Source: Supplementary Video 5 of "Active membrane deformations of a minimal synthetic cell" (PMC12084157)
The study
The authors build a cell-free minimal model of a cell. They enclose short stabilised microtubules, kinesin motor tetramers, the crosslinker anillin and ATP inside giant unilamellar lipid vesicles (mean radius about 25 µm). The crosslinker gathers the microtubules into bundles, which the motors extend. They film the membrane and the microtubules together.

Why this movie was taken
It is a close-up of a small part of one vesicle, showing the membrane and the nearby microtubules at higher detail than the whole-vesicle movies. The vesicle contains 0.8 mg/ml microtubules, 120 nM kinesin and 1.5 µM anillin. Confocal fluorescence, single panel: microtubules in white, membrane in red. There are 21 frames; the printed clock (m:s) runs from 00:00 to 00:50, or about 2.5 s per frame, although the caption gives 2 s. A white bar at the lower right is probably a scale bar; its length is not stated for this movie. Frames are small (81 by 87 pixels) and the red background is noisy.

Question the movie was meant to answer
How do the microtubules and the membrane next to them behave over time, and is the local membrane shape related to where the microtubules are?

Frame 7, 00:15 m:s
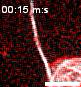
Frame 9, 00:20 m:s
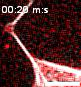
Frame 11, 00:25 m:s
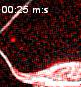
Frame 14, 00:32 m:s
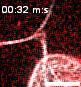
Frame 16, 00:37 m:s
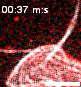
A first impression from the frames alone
The outer tube may have zipped along the near arm and stopped at a bend that already existed, rather than the vesicle reeling in a tube. Seen: at 00:30 (frame 13) the near arm has a sharp, dim, lipid-rich bend a short way out from the vesicle. At 00:32 (frame 14) the three-way junction sits at nearly the same distance from the vesicle. The sideways arm leaves the field at almost the height where the near arm left it one frame earlier, while the outer arm has jumped across the field to meet the junction. Inference: the two arms that met at the distant elbow coalesced progressively, so the junction ran along the near arm until it reached the bend, probably a filament-poor spot that pinned it. The side arm would then be a merged tube holding two filament cores, not a lengthened branch. Known: empty membrane tethers coalesce through sliding Y-junctions because this saves tube area. Coalescence of filled tubes, arrested at a core defect, is not described in the background. Notes 6 and 7 describe the slide but not the match with the earlier bend.

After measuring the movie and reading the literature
Fork on a filled membrane tube shifts fast
In one event in one synthetic cell, a three-way fork on a microtubule-filled membrane tube shifted about 34 micrometres between two frames 2.5 seconds apart, ending near a bend that was already there; the lengths fit two arms becoming one, but the travel itself, a double filament core and stopping by the bend were not shown.

Tests that fail or cannot be run come first. No frame lies between 00:30 and 00:32, so travel of the junction is inferred and a jump is not excluded. Frame 13 has no stack. The side arm's microtubule signal per length (453) is close to one bundle (408) and well below two (687), against a double core. The 'dim' bend is blurred, with integrated signal between its neighbours, against a filament gap. The junction matches the bend's distance from the vesicle in one frame only (11.5 and 11.7 um, then 16.5 um), and a frame after that it has merged into the vesicle. So the claimed arrest is not shown.

What is seen, in one event in one vesicle: a vesicle packed with extending microtubule bundles pushes out a long filament-filled membrane tube. The close-up hides the tube's far elbow, but it is a fixed crop of Supplementary Video 1, frames 37-57, which shows it. The elbow is already a three-way node with a short, dim spur for several frames before the event. Between two frames 2.5 s apart the node shifts about 34 um to just above the vesicle. Video 2 is a rotating stack of that moment and the three arms meet from every angle viewed, so the fork is not a projection accident.

The lengths fit a junction slide: the outer arm loses 44 pixels to the field edge, the 50-pixel elbow-to-bend leg disappears, and the side arm gains 60. The side arm is bright where the near leg lay and dim where the spur lay, so stretching the dim spur by reeling is unlikely as the main cause, although the vesicle moved.

Whether both bundles entered the side arm is undecided. Total signal (29.4k) is nearer the two-bundle prediction (34.2k) than one bundle (23.4k), but total visible signal also drops about 15 % and the point-by-point sum is the worst model. A brightness-pattern shift of 46 pixels is marginal (p 0.047) and vanishes after filtering. The cause, tension or vesicle motion, is untested.

The paper uses this movie only for 'poking' and says tubes retract. Fig. 3c skips the interval; I did not open Figs 1, 2, 4 and 5. The nearest paper I opened describes zippering vertices between axons; mobile ER junctions I know from abstracts, and sliding junctions of empty tethers only from memory. What is left is one fast fork shift on a filament-filled tube: a new case of a known kind. Faster volumetric imaging with raw channels would decide the rest.

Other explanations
1. Junction shifts as a membrane event but only the near-arm bundle is in the side arm, the outer bundle retracting. Fits signal per length best (453 vs 408) but underpredicts total mass (23.4k vs 29.4k). About 35-40 %, as likely as two cores.
2. Vesicle reels in the near arm and stretches the spur. Near arm shortens and the vesicle edge rises, but a dim spur (about 150) does not explain a bright 60 px arm unless a bright bundle entered from out of field. About 15 % as main cause; some contribution likely.
3. Break and re-fusion, or a jump by whipping, unseen within 2.5 s. Not needed, not excluded. About 10 %.
4. Projection overlap. Rejected for main frame 14 and frame 12; frame 13 has no stack.
5. Bend match is coincidence: the bend is where the arm leaves the moving vesicle corner. One frame pair, edge uncertain by a few pixels, and distance already 16.5 um a frame later. More likely than pinning.

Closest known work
Nearest paper opened: PMC5478281. Axon shafts zipper and unzipper through a moving vertex set by adhesion versus tension; entangled vertices can block unzippering. Same: moving Y-vertex that shortens a network, structural entanglement can limit it. Differs: adhesion between separate cells, about 1 um/min, no shared lumen. What is left as new: a fast fork shift on a filament-filled lipid tube, one event.
Not opened, abstract openings only: PMC11494354 (ER as an active liquid network, tension-driven shrinking and junction mobility), PMC8355327 (ER tubule dynamics), PMC7680900 (fascin-actin bundles shaping GUVs).
Coalescence of empty tethers by Y-junction sliding is recalled as established; searches did not return it, so it is a lead, not a test.
PMC12084157 is the source (opened).

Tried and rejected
Outer-arm brightness pattern as tie-points: 46.5 px shift, r 0.86, phase-null p 0.047; high-pass gives lag 0; trimmed gives 48.5 px; controls 48-49 give -10 (trimmed +2, p 0.027), 50-51 give +4 (trimmed 15.5, p 0.18), 48-50 gives 34.5 (p 0.14). Suggestive only. Point-by-point models of the side arm: near r 0.08, rmse 137; outer r -0.27, rmse 236; sum r -0.12, rmse 307; the sum is the worst fit. Spur vs same stretch later: 150 vs 116. Lipid-below-sum test: not separable from MT signal. Filament-poor bend: not supported. 3D lengths from hand-read rotation coordinates at frame 14: side 37 to 40, near 22 to 22, outer segment 28 to 35 px, so 2D lengths of the outer arm are underestimates; frame 13 cannot be corrected likewise.

